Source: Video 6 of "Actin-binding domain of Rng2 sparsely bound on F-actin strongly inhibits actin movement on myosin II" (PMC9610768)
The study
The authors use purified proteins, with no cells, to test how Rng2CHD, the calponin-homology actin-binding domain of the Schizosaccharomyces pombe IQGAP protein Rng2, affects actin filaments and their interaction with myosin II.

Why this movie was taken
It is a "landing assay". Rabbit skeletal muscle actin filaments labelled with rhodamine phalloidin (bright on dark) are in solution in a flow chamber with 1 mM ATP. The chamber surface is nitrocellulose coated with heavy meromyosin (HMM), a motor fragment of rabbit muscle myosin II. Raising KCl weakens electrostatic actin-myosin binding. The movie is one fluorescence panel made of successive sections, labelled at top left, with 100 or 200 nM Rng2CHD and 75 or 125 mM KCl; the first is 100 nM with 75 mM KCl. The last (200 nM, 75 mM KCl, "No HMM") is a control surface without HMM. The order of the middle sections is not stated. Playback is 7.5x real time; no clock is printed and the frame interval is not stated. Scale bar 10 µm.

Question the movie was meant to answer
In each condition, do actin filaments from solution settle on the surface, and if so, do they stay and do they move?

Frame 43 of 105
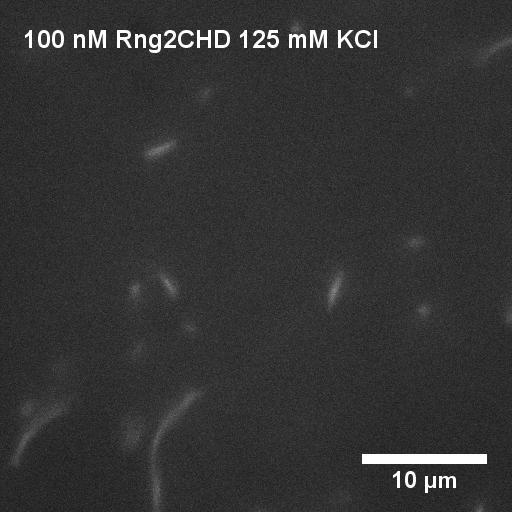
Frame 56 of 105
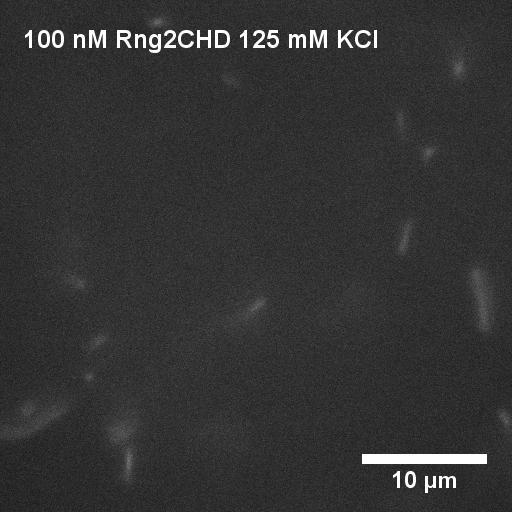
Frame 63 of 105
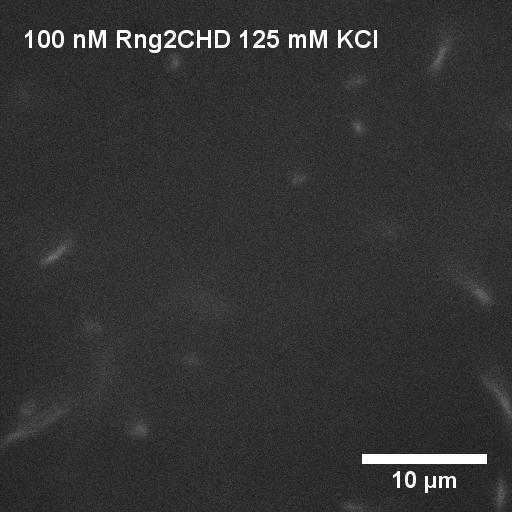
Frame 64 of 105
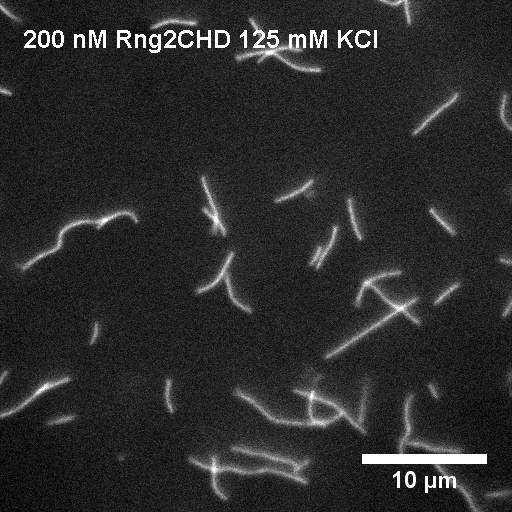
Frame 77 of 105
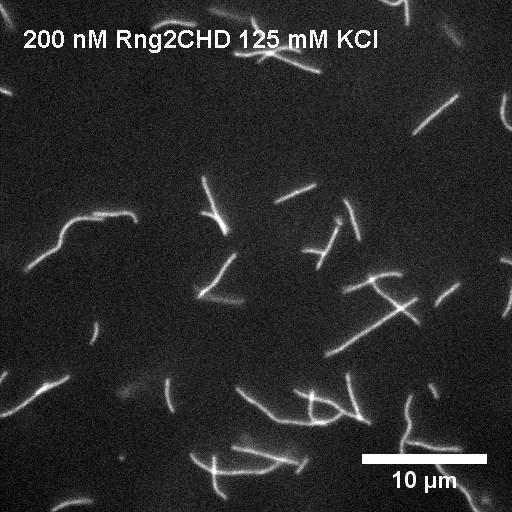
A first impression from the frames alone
Doubling Rng2CHD switches capture from almost none to a well-populated surface. Seen: at 100 nM filaments pass and leave, apart from two possible local tethers. At 200 nM most of several tens of filaments are held. Known: a simple one-site binder well below its Kd (about 0.9 µM for the N-terminal region, cited in the notes) should only roughly double its occupancy. Inference: such a steep response to sparse binding suggests an amplifying step. Rng2CHD may change actin cooperatively beyond its own site, or filaments may need a threshold number of simultaneous HMM bonds. Loading time, filament density or field choice could exaggerate the difference, since each condition is one field.

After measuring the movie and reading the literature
Doubling Rng2CHD lets actin stick despite salt
In salty buffer almost no actin filaments stay on a myosin-coated surface with 100 nM of an Rng2 fragment, but many stay with 200 nM; the paper already says this, and the movie (one field per dose) cannot tell whether many weak bonds, a cooperative change in actin, or differences between chambers make the change so sharp.

What is untested comes first. The claim of an amplifying step needs a dose series, occupancy measured at 125 mM KCl, varied HMM density and repeat chambers. None is in the movie or in what I read of the paper: there are two doses and one field per dose. My one available test of bond number, the length of held filaments, was not significant (9 held single filaments at 200 nM/125 mM).

What is seen is clear. At 125 mM KCl and 100 nM Rng2CHD, 0 of 13, 0 of 7 and 0 of 10 objects were held in the first, middle and last frame; at 200 nM, 21 of 27, 23 of 25 and 20 of 26 were. With no HMM at 75 mM, 0 of 13, 0 of 10 and 0 of 14 were held. Held length was 0 against 100 µm, or 6.6 against 104 µm at a permissive threshold. At that threshold the 100 nM field shows more persistence than the controls (overlap at lag 5 of 0.39 against 0.17). That excess lies in the lower-left corner where the reader noted possible tethers; without it, the value is 0.13. So 'almost none' is right, and 'none' would be too strong. At 75 mM the same doubling gave 3.2-fold.

Chamber differences remain possible, since HMM density and filament supply are uncontrolled across single fields. Loading time alone is unlikely: filaments visit the 100 nM surface without being held, and detected length there does not grow.

Mechanism is inference. That a simple binder roughly doubles occupancy is correct arithmetic (10% to 18%), but the Kd comes from 25 mM KCl and from free Rng2CHD of about 0.2 µM upward. Occupancy is also not capture: filaments held by many weak bonds can respond steeply to a small change per bond, as is established for other multivalent systems. My toy model shows this is possible, but its answer runs from 2- to 318-fold with assumed inputs, so it is not evidence for it. The paper's 3.7-fold rise in S1 binding at 75 mM supports a per-bond effect, while Rng2CHD lowers S1.ADP binding. Cooperative actin change, which the authors infer from AFM, is neither shown nor excluded here.

The source paper states the finding in Results and shows it in Fig S2B, including that the 200 nM filaments are loosely held. What is left is a count, and a caution that a steep response need not mean cooperativity.

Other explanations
1. Cooperative change of actin by sparse Rng2CHD (about 25% as main source; may coexist). For: supertwisting is reported at 1.3% occupancy, nearly saturated at 40%; the authors speculate it drives the stronger weak binding. Against: two doses with one near zero cannot give a Hill slope; an effect already large at a few percent might be expected to change little from 10% to 18%.

2. Chamber differences: HMM density, filament supply, loading time (about 20% for most of the contrast). For: one field per condition, no replicate stated for this assay in the passages read. Against: 10 nM actin is given for all; filaments visit the 100 nM surface yet are not held, and detected length there does not grow in the window (16.9 to 10.2 µm), so longer loading is unlikely to fill it. HMM density is untested.

3. Direct Rng2CHD bridge between actin and HMM (about 5%). For: raised by the authors. Against: myosin Kd about 19 µM at 25 mM and 108 ± 136 µM at 75 mM, which they call unreliable.

4. Non-specific sticking. Against: 0 held with no HMM at 75 mM. No no-HMM control exists at 125 mM, so not excluded there.

5. Steeper binding of Rng2CHD itself. The Kd was measured at 25 mM KCl with free Rng2CHD from about 0.2 µM up; at about 0.2 µM the points lie above the one-site fit (my reading of Fig 2B). True occupancy at 100 nM and at 125 mM KCl is not known.

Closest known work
Nearest: PMC9610768 (source, opened): the same observation, in text and Fig S2B. Left as new: object counts only, and the point that steepness need not mean cooperativity.
PMC9523699 (opened, passages): cofactors rescale single-bond affinity and give supralinear binding of multivalent probes. Same logic, not actin or myosin.
PMC10077582 (opened, passages): multivalent binding turns a gradual change in an interaction parameter into a sharp on/off response; same logic, other systems.
PMC9561149 (opened, passages): caldesmon crosslinks myosin II to actin-tropomyosin; no such dose switch in the passages read.
PMC5071871 (opened, passages): same group's cooperative actin changes with myosin and cofilin; supports rival 1 in kind only.
PMC4995457 (abstract opening only): number of HMM per filament in motility assays.

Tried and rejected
- First segmentations counted the scale bar as a held filament and used a wrong pixel size; redone in checks.
- A noise estimate inflated by filament density missed most filaments at 200/75; replaced.
- The claim that 100/125 equals the controls at every threshold: failed at 5x noise; true only outside the lower-left corner.
- Length selectivity as a sign of bond-number threshold: not significant, n=9.
- The toy bond model as positive evidence: its output ranges from 2- to 318-fold with assumed inputs, so it only shows possibility.
- Slow filling as the cause: no net growth in either 125 mM section.
- Searches found no separate report of an Rng2CHD landing dose response; they cover titles and abstracts only.

